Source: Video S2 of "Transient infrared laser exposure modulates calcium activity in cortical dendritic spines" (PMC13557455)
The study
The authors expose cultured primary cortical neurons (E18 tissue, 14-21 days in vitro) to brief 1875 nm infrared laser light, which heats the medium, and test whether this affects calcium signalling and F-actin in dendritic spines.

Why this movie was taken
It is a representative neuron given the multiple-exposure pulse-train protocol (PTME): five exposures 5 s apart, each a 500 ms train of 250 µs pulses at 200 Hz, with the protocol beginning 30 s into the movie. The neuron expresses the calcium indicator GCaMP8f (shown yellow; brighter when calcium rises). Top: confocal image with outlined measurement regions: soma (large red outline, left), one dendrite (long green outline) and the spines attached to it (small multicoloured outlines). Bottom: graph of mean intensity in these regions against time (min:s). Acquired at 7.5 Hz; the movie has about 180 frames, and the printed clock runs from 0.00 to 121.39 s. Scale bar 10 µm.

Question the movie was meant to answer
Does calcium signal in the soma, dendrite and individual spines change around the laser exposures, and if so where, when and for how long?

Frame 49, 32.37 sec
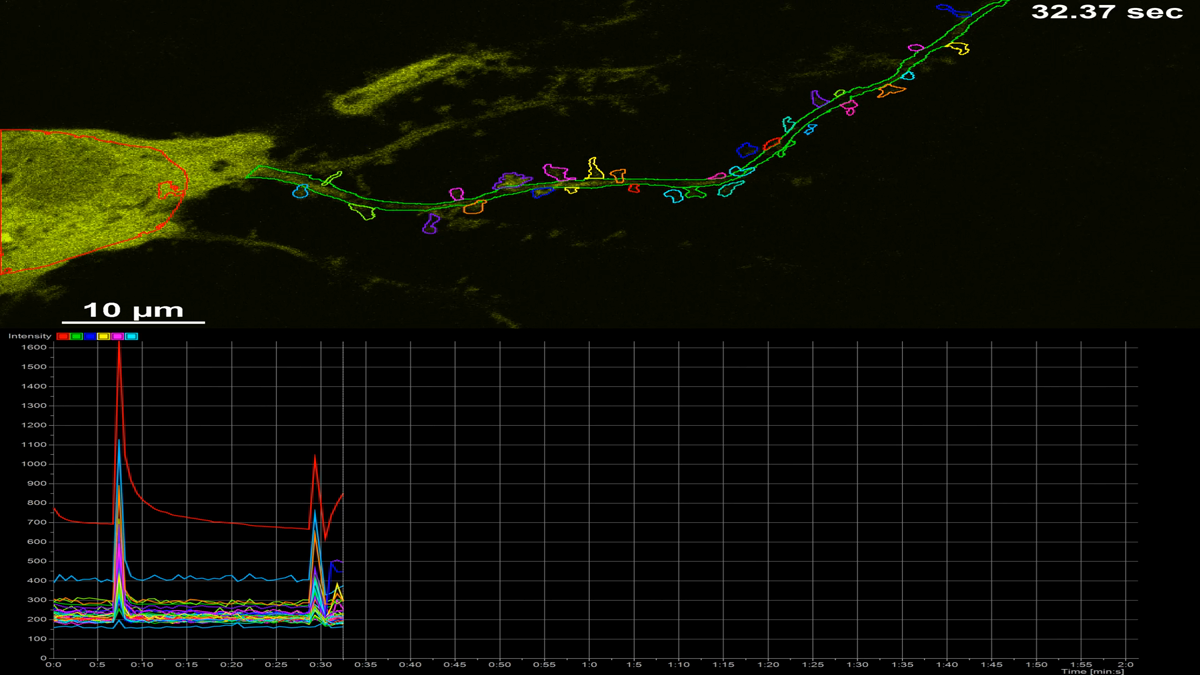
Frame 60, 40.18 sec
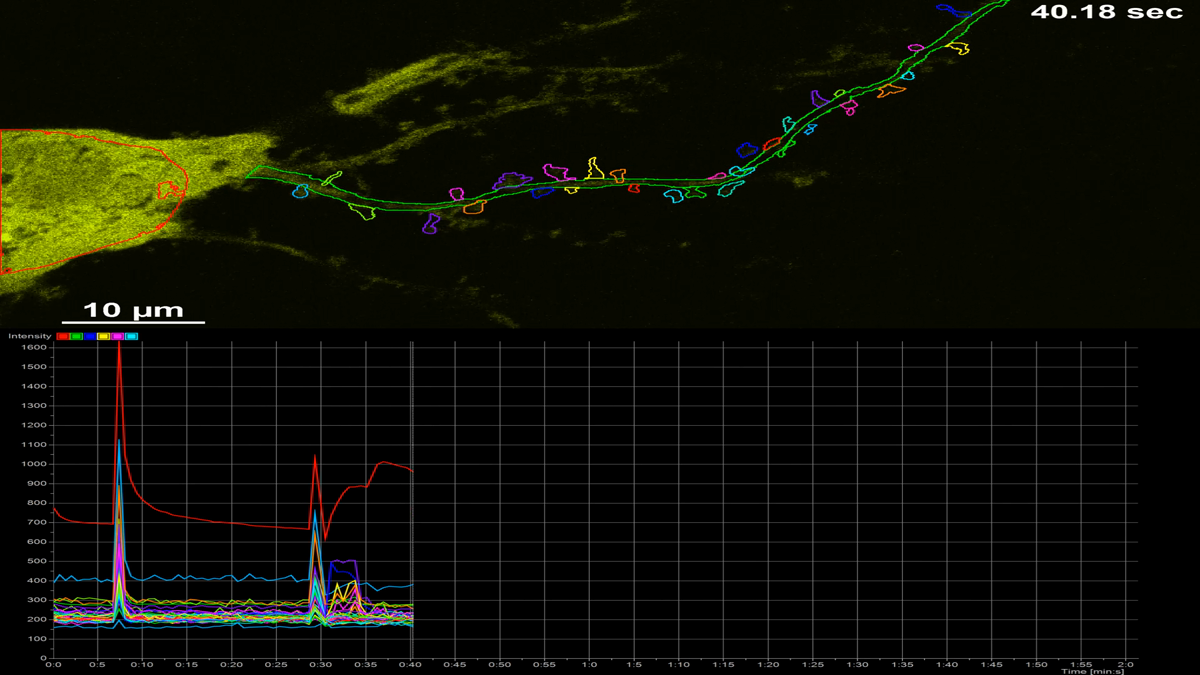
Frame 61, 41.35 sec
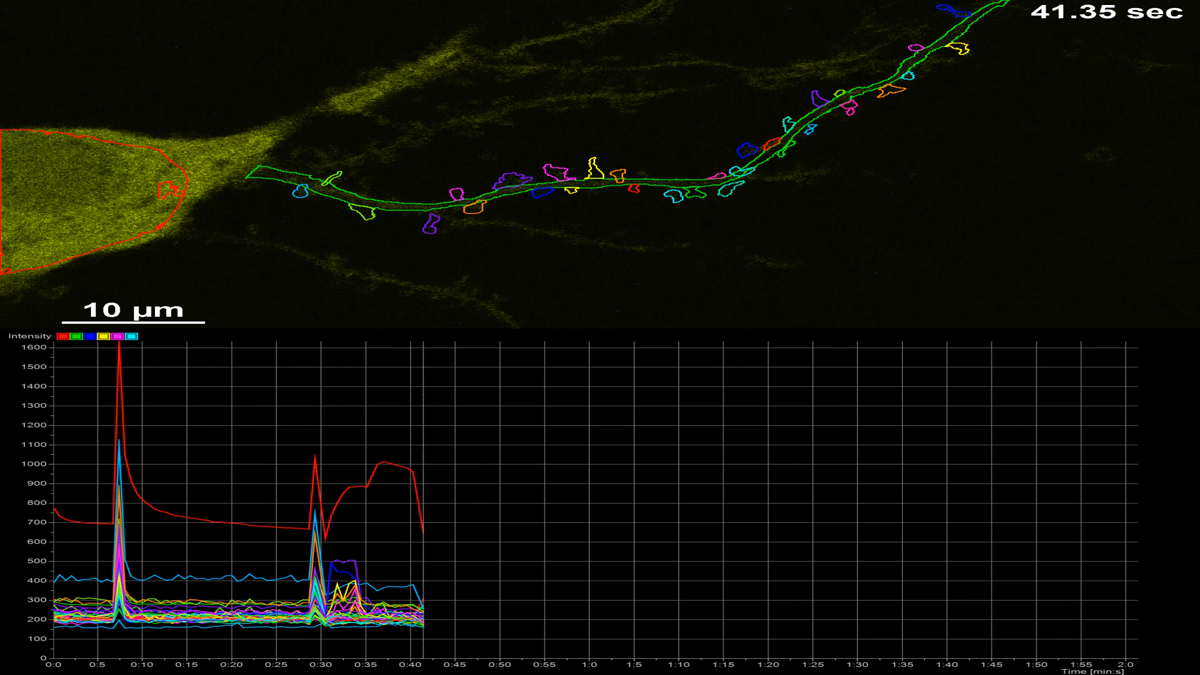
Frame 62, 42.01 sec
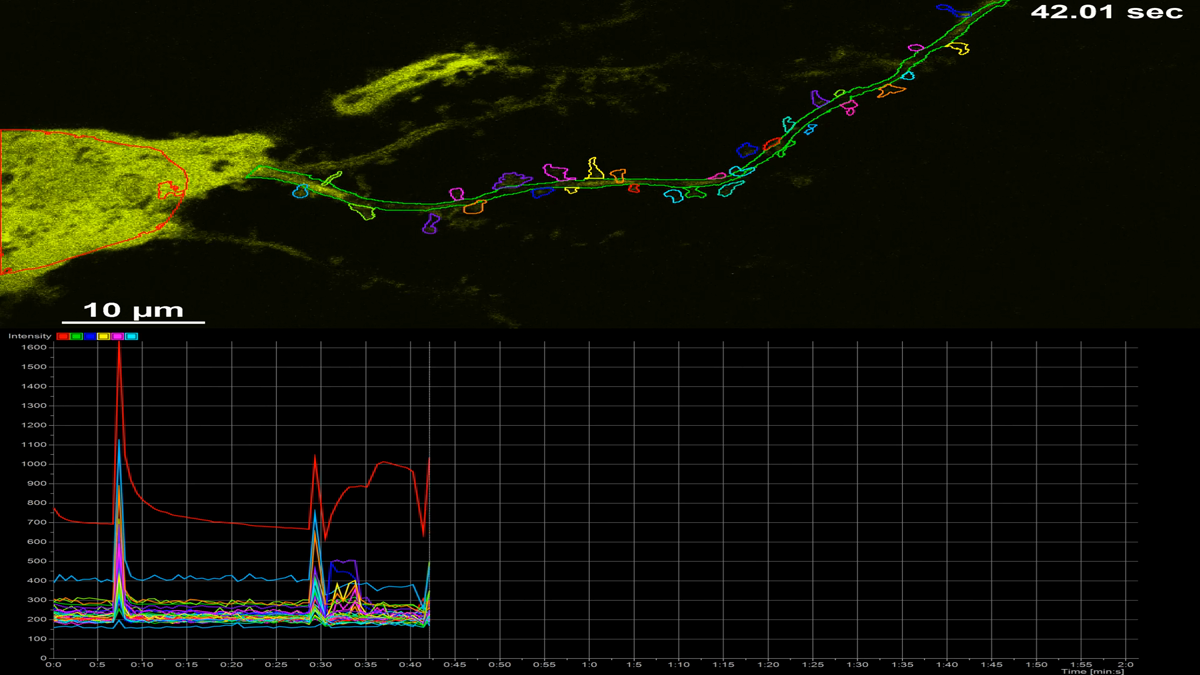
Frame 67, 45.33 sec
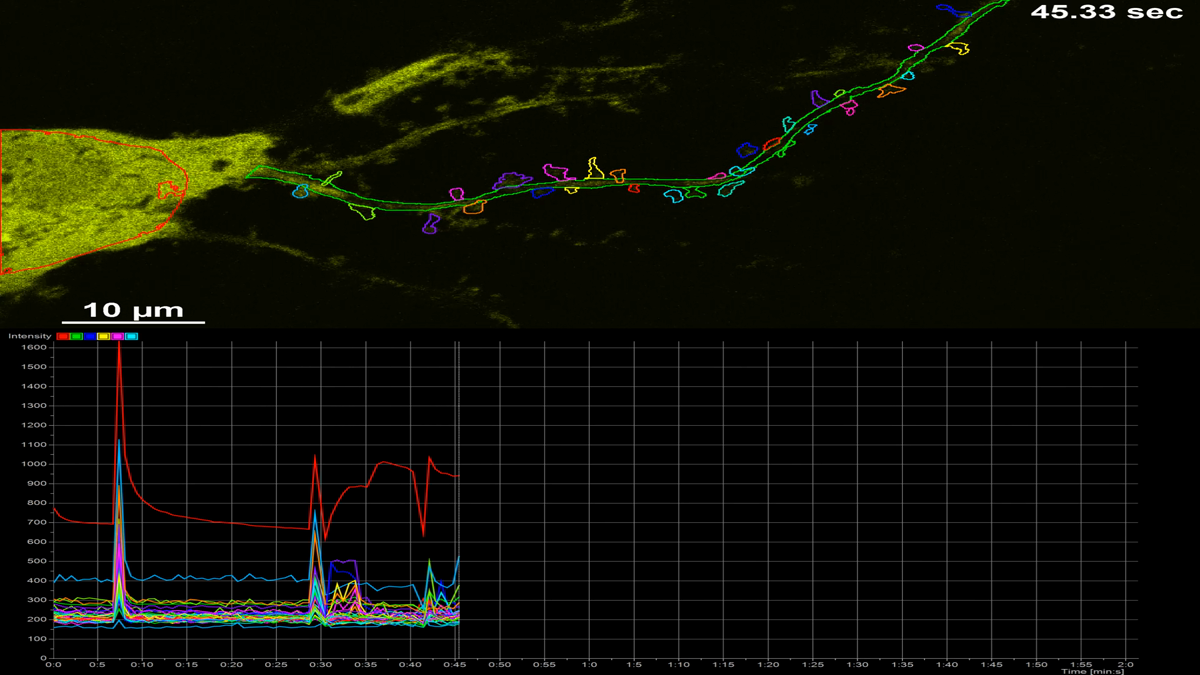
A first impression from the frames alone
Asynchronous local calcium events begin after the first exposure and outlast the last train by more than a minute, with no somatic burst. Seen: outside the two cell-wide bursts, the 30 s baseline has almost no isolated spine or branch events. From 31 s, separate sites brighten at scattered times, most often at about 42-70 s. They thin out but are still present at 121 s, while the soma falls smoothly. Known: heat from brief infrared trains should dissipate within seconds. Inference: the trains leave a longer-lived state, such as raised spontaneous glutamate release, sensitised store release or altered network input. The neuron seems to move from rare synchronous signalling to frequent compartmental signalling. There is no sham, so ordinary waxing of network activity remains possible.

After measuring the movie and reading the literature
Lasting local calcium flickers after infrared laser trains
In one neuron given five brief infrared heating trains, 280 of 281 detected local calcium flickers came after the first train and they continued to the end of the movie without a new cell-wide burst, which is the main result the source paper already reports.

The limits come first. This is one five-train neuron with no sham, no blocker and no calcium-insensitive channel, so cause and mechanism cannot be tested in the movie.

What is seen is firm. Before the laser the neuron signals almost only as a whole. From 31 s, small patches on its branches flicker: 280 of 281 detected events, at 82 sites, came after the first train, with none in the downward control. The quiet baseline is not blindness: 98 of 119 real events pasted into pre-laser frames were found. All five regions of the field took part; 77 events at 46 sites came after 90 s, when the soma was back near its starting level. Among outlined regions large enough to measure, 0 of 10 were active before and 6 of 10 after the last train. Sites within 2 um flicker together (0.465); at 5-10 um the correlation is 0.017, barely above chance.

Several measurements cut against a broader claim. In Video S1 (single train) the rate rose from 0.11 to 0.67 events per second but was back at 0.125 by 80-120 s, and 8 of its 18 later events lie on one thin neurite. Long persistence is therefore counted in one of two movies. A cell-wide burst at 29.21 s fell just before the first train; the larger burst at 7.3 s was followed by only one event, which argues against burst after-effects without excluding them. A lasting image change follows train 1. The increase across inter-train windows cannot be separated from elapsed time.

The source paper already reports the finding and cites this video for it: responding spines rise from 2.1% to 8.8% with one train and 36.7% with five, and activity stays raised for 80 min. All supplement pages were viewed; main-figure images could not be opened, so captions and text stand in.

The first reader's interpretation is half right. A longer-lived state after five trains is supported. The suggested glutamate and network causes are disfavoured, since AP5 and CNQX each left responses at control level; primary store release is disfavoured, since removing external calcium abolished them. Store-operated amplification stays open. The authors propose an unidentified channel or altered membrane fluidity, and concede that sublethal damage cannot be ruled out at modelled peaks of 64-75 C.

What is left as new is small: the spatial scale of synchrony and flicker on unmeasured branches, in one cell.

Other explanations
1. Raised glutamate release or network input (first reader): fits brief, small, nearly independent sites; AP5 and CNQX each left responses at control level, though joint block and TTX are not reported in what I read. About 8%. 2. Store release as primary source: fits the slow somatic rise; removing external calcium abolished spine events, but store-operated or calcium-induced amplification stays open. About 8%. 3. Ordinary waxing of activity, or an after-effect of the 29.21 s burst: no sham movie; against it, 1 event followed the bigger first burst and the paper shows dependence on exposure number and temperature over 15-18 neurons per protocol. About 6%. 4. Focus, drift or thermal lens: a lasting image change after train 1 is real, but it cannot give brief upward-only local events (0 downward), and pre-laser sensitivity was 82%. About 3%. Sublethal heat injury is a possible cause of the leading explanation rather than a rival to it.

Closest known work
Nearest is the source paper itself, PMC13557455 (opened): same phenomenon, same movie, 15 neurons per protocol. Left as new: only the spatial scale of synchrony and mapping onto unmeasured branches in one cell. PMC13481085 (opened, passages): infrared calcium responses in primary rat cortical neurons, spiking and basal, partly dependent on external calcium; no lasting asynchronous spine events in the passages read. PMC8105372 (opened, passages): infrared-evoked calcium in mouse cortex in vivo; evoked cell responses. PMC9393153 (opened, passages): laser heat transients in sensory neurons, reduced by capsazepine and spreading within the cell; different from independent sites.

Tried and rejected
First detector: 652 upward and 136 downward detections, driven by soma, initial bleaching and a missed defocus frame; discarded. At 0.4 dF/F the kept detector gave 390 up, 4 down in S2. Drift script returned nothing and was rerun. Blindness before the laser, concentration in a few sites and chance synchrony were tested by injection, site counts and a time-shifted null. Only 10 outlined regions in S2 and 6 in S1 had measurable interiors, and the identity of the magenta S1 trace was not matched to a region. Withdrawn from the first version: that S1 shows a long-lasting effect, full independence beyond 5 um, and recruitment with each train. True durations (paper: about 189 ms) cannot be measured at one frame in five.

